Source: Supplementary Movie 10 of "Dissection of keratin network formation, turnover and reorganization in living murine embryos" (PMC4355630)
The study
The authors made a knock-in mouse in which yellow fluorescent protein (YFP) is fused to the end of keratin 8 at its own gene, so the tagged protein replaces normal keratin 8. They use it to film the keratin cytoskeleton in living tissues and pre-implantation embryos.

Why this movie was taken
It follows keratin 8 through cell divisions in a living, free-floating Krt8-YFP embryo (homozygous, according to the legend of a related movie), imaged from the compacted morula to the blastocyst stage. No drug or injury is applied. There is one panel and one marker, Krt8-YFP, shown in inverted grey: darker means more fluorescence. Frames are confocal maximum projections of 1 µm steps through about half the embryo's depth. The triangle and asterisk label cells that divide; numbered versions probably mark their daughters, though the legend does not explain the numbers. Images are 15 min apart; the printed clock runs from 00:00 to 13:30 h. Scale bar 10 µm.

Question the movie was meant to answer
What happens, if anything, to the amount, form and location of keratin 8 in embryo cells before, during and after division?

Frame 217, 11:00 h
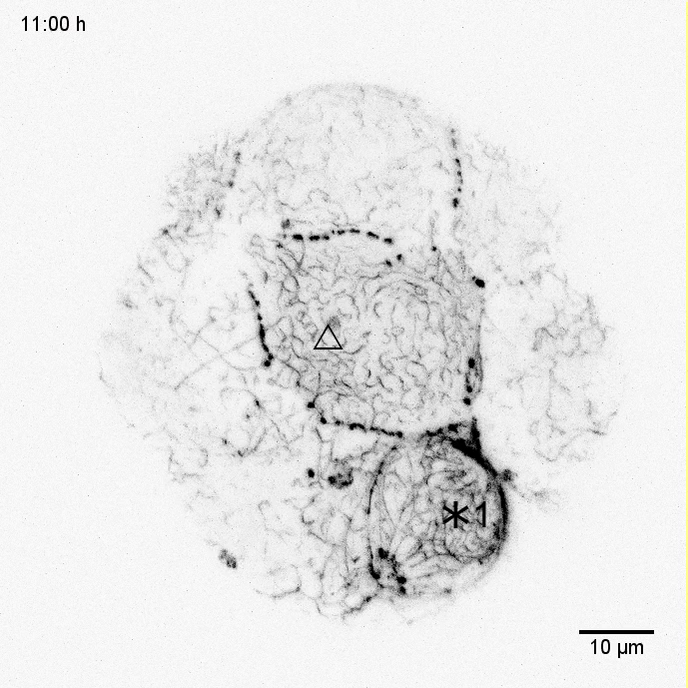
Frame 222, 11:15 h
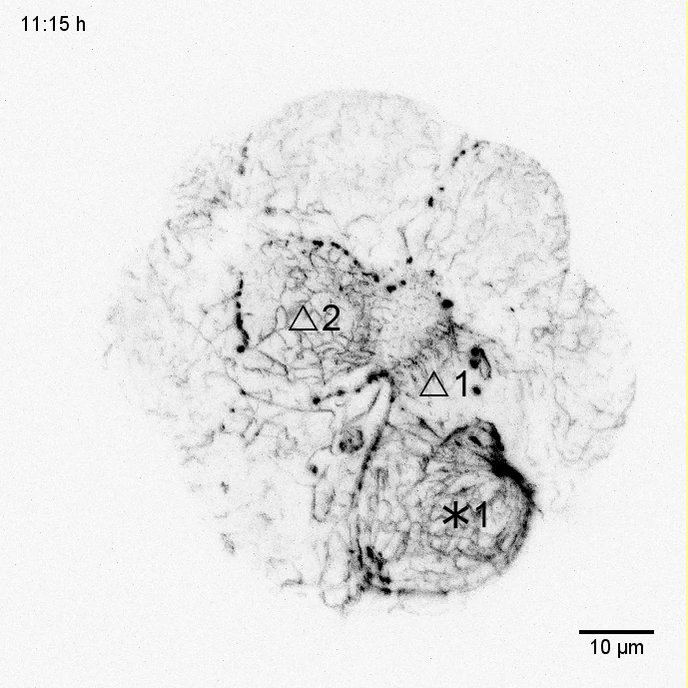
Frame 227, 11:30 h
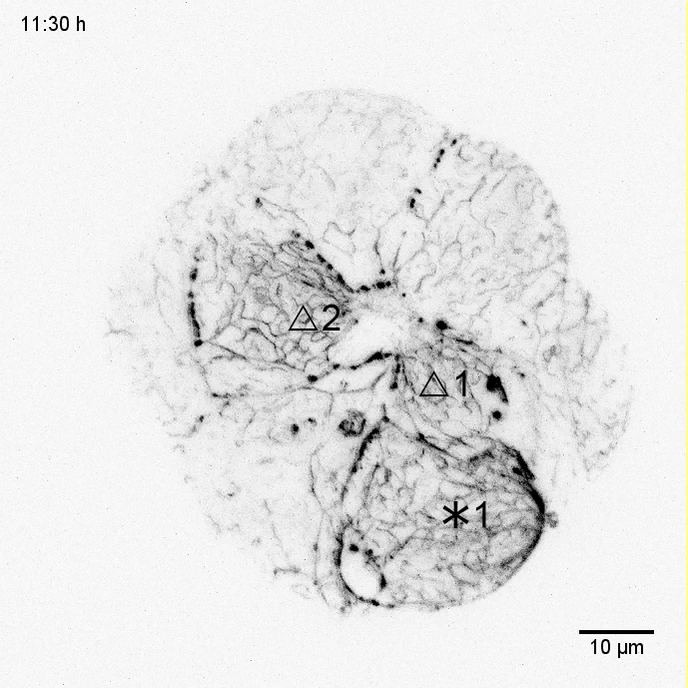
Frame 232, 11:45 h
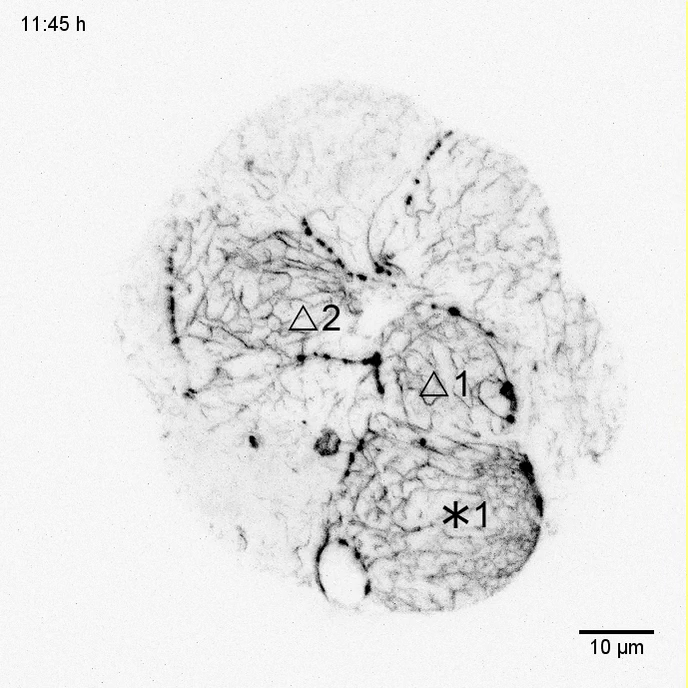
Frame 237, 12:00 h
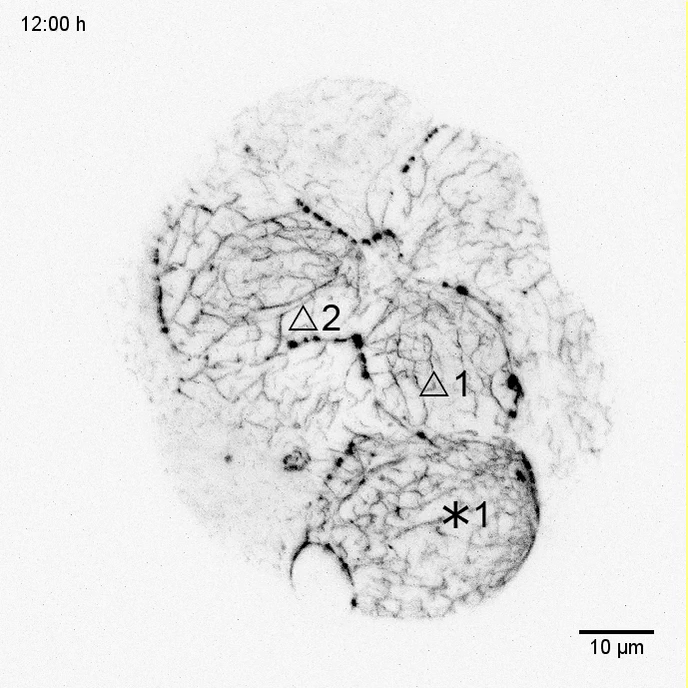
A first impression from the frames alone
Keratin in undivided neighbours straightens and points at the ingressing furrow. Seen: when the triangle cell pinches (11:15 h), long, fairly straight Krt8-YFP strands appear in adjoining cells. One set fans from the upper tip of the cleft into the upper-outer neighbour and is still clear at 11:45-12:00 h. Another runs away from the lower tip, beside the dotted contact drawn into the cleft. At 10:15 h these regions held shorter, more randomly oriented threads. Known: keratin is coupled across desmosomes and can align under load. Inference: the furrow pulls on retained contact dots, and neighbours take up the load by aligning filaments. The notes treat keratin mostly within each dividing cell, so this multicellular response is unexplained. Turning and overlap in the projection are the main alternatives.

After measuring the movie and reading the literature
Keratin strands beside a dividing cell's furrow
When one cell of an early mouse embryo pinches in two, keratin strands in a neighbouring cell come to point at the pinch site, but that neighbour was rebuilding its own keratin network at the same time, so pulling by the furrow remains untested.

What cannot be tested here comes first: no cut, membrane marker or depth information exists, so whether a furrow pulls keratin straight in neighbouring cells is open. The count is also small. Of four furrow tips in two dividing cells, one shows a lasting fan, one a brief signal, one a single strand, and one almost nothing.

The fan is in the upper-outer neighbour of the triangle cell in Movie 10. Its filaments are not significantly radial at the pinching frame, 11:15 (0.16, interval includes zero). Order then rises to 0.26, 0.34 and 0.40 by 12:00 and 0.45 at 13:00, before falling to 0.18. At 11:45, 12:00 and 13:00 it exceeds all random foci in the same frame. In the lower neighbour it reaches 0.28 at 11:30 and is 0.04 at 11:45; strands already met that contact before furrowing.

The neighbours were not quiet bystanders. The upper-outer cell lost practically all resolvable filaments at 09:45-10:00 while its diffuse signal rose, then rebuilt them by 12:00. Its contact dots stayed bright and the next cell kept its filaments, so focus alone is a poor explanation. This is the sequence that the paper describes for mitosis, though I did not see that cell divide. Little network existed to be straightened. The lower neighbour turned diffuse soon after pinching.

Movie 9, with 5-min steps, offers the best case for a pull. Contact dots at its lower tip are drawn in about 7 um and an attached strand lengthens; order peaks at 0.65. But one strand carries most of this: to either side, order is generally indistinguishable from zero except at frame 77. The upper tip clears zero in one tested frame, 0.28. The strand could be an edge-on border. Movie 8 has weaker hubs, 0.17-0.20, with no furrow.

The best-supported reading, about even odds, is that the neighbour's new filaments grow from desmosome dots that the furrow has gathered, so they converge there. A true pull on existing filaments is less likely, about one in five.

The source figures contain these strands unmarked (Fig. 7); the text concerns dividing cells. The nearest opened paper, PMC7010626, describes desmosome-seeded radial spokes that move with desmosomes. What remains is their convergence on a neighbour's cleavage site, which nine searches did not turn up. The test is to image interphase neighbours in 3D and cut one contact dot.

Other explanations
A. Furrow pulls and aligns existing neighbour filaments (first reader), about 20%. For: in Movie 9 the lower contact dots move in about 7 um (y 804 to 689 px), and radial order rises from 0.13 [-0.21,0.48] at frame 62 to 0.65 [0.37,0.80] at frame 82, above all random foci, while an attached strand lengthens from about 1 to 3.5-6 um. Against: that order comes mainly from one strand; either side of it S is 0.11 [-0.03,0.36] and -0.10 [-0.52,0.30] at frame 82, and -0.16 and -0.14 at frame 97; only frame 77 has both sides positive (0.36 and 0.35). The upper tip is near zero except frame 87 (0.28 [0.02,0.48]). In Movie 10 little network existed to align. 
B. Turning or projection overlap, about 20%. For: the embryo shifts at 11:00-11:15 and only projections exist; lower strands lie beside daughter 2. Against: the fan sharpens after the shift; contact dots and the right-hand cell were visible throughout. 
C. Movie 9 strand is an edge-on border between two lower neighbours. For: later V-shaped, persistent. Against: no dots on it. Not excluded. 
D. Hubs at contacts are ordinary, about 10%. For: Movie 8 hub with no furrow, S 0.17-0.20. Against: weaker than 0.34-0.45. 
E. Noise or scaling: unlikely for 11:45-13:00; cannot be excluded for 11:15.

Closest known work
Nearest, opened in passages: PMC7010626. Same mouse; filaments form at desmosomes and become radial spokes, and in keratinocytes desmosomes and filaments move as a unit. What is left as new: such spokes centred on a neighbour's cleavage site, seen as a fan at one tip. 
PMC4355630 (source, opened): same movies, dividing cells only. 
PMC5361196 (opened passages): Xenopus epithelium; cytokinesis deforms junctions, cadherin tension changes little, and another structure might carry load. Keratin not found in it. It cites Herszterg 2013 and Guillot & Lecuit 2013 on neighbours in cytokinesis; those were not opened. 
PMC9751397 (opened passages): Krt8 reporter embryos; mentions Lim 2020 on unequal keratin inheritance in division (not opened). 
PMC6290003, PMC8932528, PMC9577410: abstract openings only; desmosome load, keratin spokes, tension and desmosomes.

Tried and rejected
Orientation run with an axis error (59 for 30 degrees) discarded. First null run returned nothing; rerun as a check. My earlier reading that Movie 9 was a clean replicate was narrowed after a check showed that one strand carries most of the order. Pre-furrow order in the upper-outer neighbour is weakly measured (108-897 ridge pixels against about 2,700 later). Tips were placed by eye and sectors chosen after seeing the movie; no correction for that choice. Strand length in Movie 9 is broken by segmentation (1.5 um at frame 92, 1.0 at 112, 4.0 at 132, 0 at 152), so it is only a rough rise. Single filaments could not be followed over 15 min, so straightening was not tested.

